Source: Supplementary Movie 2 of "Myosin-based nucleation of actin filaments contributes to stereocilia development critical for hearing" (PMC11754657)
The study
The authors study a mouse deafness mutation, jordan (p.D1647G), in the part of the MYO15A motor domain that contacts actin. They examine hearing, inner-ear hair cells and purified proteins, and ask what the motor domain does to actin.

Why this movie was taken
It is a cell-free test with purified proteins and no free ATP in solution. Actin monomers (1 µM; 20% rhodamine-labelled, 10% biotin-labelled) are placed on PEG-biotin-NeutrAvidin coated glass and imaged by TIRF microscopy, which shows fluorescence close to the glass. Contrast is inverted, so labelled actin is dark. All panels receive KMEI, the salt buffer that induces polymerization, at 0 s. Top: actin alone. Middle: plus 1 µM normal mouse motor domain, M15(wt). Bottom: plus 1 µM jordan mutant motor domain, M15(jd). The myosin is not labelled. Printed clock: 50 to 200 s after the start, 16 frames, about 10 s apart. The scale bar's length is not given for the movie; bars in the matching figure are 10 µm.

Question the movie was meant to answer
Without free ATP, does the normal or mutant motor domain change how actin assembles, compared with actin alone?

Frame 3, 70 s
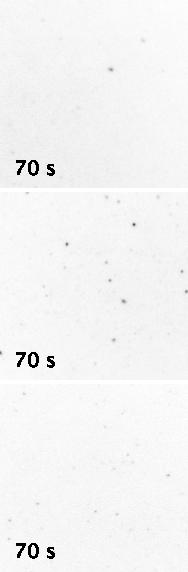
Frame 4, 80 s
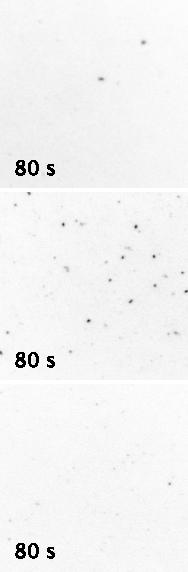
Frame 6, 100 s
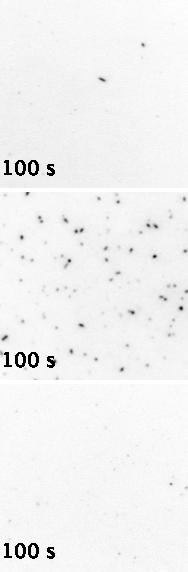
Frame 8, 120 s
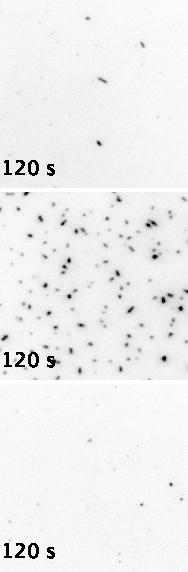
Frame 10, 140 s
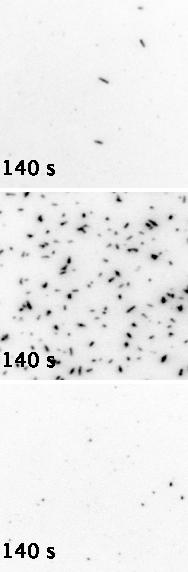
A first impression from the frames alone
Jordan may separate two motor-domain effects: nucleation boost lost, slowing of elongation kept. Frames: jordan actin reaches about nine small assemblies by 200 s, similar in number to the seven of actin alone but shorter. Its densest assembly has been on the glass since 80 s, as long as the central actin-alone filament, yet ends at roughly 1 µm against about 2.4 µm (if the bar is 10 µm). Late nucleation cannot explain that one. No jordan filament arrives from solution as a long rod, whereas one does with actin alone at 170 s, so growth may also be slow in the bulk. Inference: the mutant motor still engages actin (filament sides, barbed ends or monomers) but cannot stabilise a nucleus. A motor that simply failed to bind actin should look like actin alone. My notes cite other work (PMC9299544) reporting that normal motor domain also slows elongation, which would make this a separation of function. Limits: two measurable rods, one field.

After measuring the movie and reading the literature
Deafness-mutant myosin still slows actin filament growth
In a test tube without ATP, the deafness-mutant myosin motor makes no burst of new actin filaments but the filaments that form lengthen about half as fast, a result the source paper already measures, plots and states.

The test that would settle the mechanism, growth of preformed seeds with jordan, cannot be run from this movie, and the only other movie contains ATP. What can be checked is whether jordan filaments lengthen more slowly here. They do, and the paper already says so.

At 200 s the jordan field holds 9 objects, actin alone 7, and wild type over a hundred. In 8 of 8 jordan objects lengthening was slower (0.3-10.2 nm/s) than in 4 of 4 actin-alone filaments tracked for at least 8 frames (13.2-20.9 nm/s). A stricter tracker agreed. The one same-age pair grew at 7.3 and 13.2 nm/s, so late nucleation alone fails. Steady background and rods lying in plane argue against defocus.

Several measurements pull the other way. The jordan object of the pair was already smaller at 80 s, contrary to the first reader. A fifth actin-alone filament, seen for only four frames, lengthened at 8.0 nm/s. Brightness gain separates the panels less clearly: the best jordan objects gain nearly as much as actin alone, because they are brighter per length. Unknown panel contrast makes that hard to read, but thicker jordan filaments are not excluded. My wild-type rates do not reproduce the paper's.

The paper supplies the stronger evidence. Fig. 7I gives about 18 nm/s for actin alone, 6 for wild type and 9 for jordan, with 40, 40 and 47 filaments, and Fig. 7H shows no significant density rise with jordan. The text states both results, and bulk assembly is slower with jordan. A 2022 paper had already cited the jordan rate from the 2021 preprint. Nothing new remains.

In the ATP movie, early jordan filaments are not slower (n=3), as the paper reports; late ones in my tracks were not slower either, which does not reproduce Fig. 7F, but those tracks are poor.

The wording 'separation of function' goes further than the data. Jordan slows growth less than wild type in Fig. 7I, and its apparent affinity for actin is about four-fold weaker. One graded binding defect, with nucleation the more sensitive step, could give both effects (inference). Whether slowing acts at filament sides, barbed ends or monomers is untested. Three of 8 jordan objects hardly grew, but similar dots occur with actin alone in Movie 1.

Verdict: real, largely correctly read, and in the source paper.

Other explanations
1) Late nucleation only. Against: the same-age pair differs nearly two-fold in slope (1 pair). 0.03.

2) Focus, tilt or display scaling. Against: steady background, in-plane rods, two thresholds. For: panel contrast may differ, and jordan rods are brighter per length. Scaling would not easily halve a length slope. 0.05.

3) Jordan binding lowers the free monomer pool. Not excluded; it needs a monomer-binding test that the movie cannot give. Depletion by filaments is unlikely with 9 short objects. 0.2 as a contributor.

4) Thicker or doubled jordan filaments: similar actin gained but less length. For: higher added brightness per µm in the five growers. Against: unknown panel scaling, blur in short rods, and the brightness gain still somewhat lower. 0.1.

5) One graded loss of actin affinity, with nucleation more sensitive than slowing. For: kATPase rises from 29 to 114 µM; jordan slows less than wild type; low-dose wild type (0.1 µM) does not stimulate and inhibits over time. Against: PMC9299544 argues affinity cannot be the sole explanation. 0.4, compatible with the observation.

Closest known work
PMC11754657 (source, opened): same movie, same result, more filaments. Left as new: nothing beyond the phrase 'separation of function'.

PMC9299544 (opened, passages read): wild-type motor, nucleotide-free or with ADP, slows elongation to about 7.5 nm/s from about 16, 'indistinguishable' from rigor jordan in the 2021 preprint; it places the jordan defect at nucleus formation. Differs: structural work and ADP.

PMC6858320 and PMC7948958: search snippets only, not opened; myosin 1b as a depolymerase and myosin 15 ATPase kinetics.

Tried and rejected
Wild-type rates from thresholded length (10-16 nm/s) do not match the paper's 6; I suspect crowding, merging and brightening, but did not prove it. Late Movie 1 rates do not show the paper's post-burst slowing and are unreliable. Brightness as a check on length: weaker separation, confounded by unknown panel scaling. Long-rod arrival: one event, not used. A check returned no output and was rerun as a check. My earlier statement that the rates do not overlap holds only for tracks of 8 or more frames.

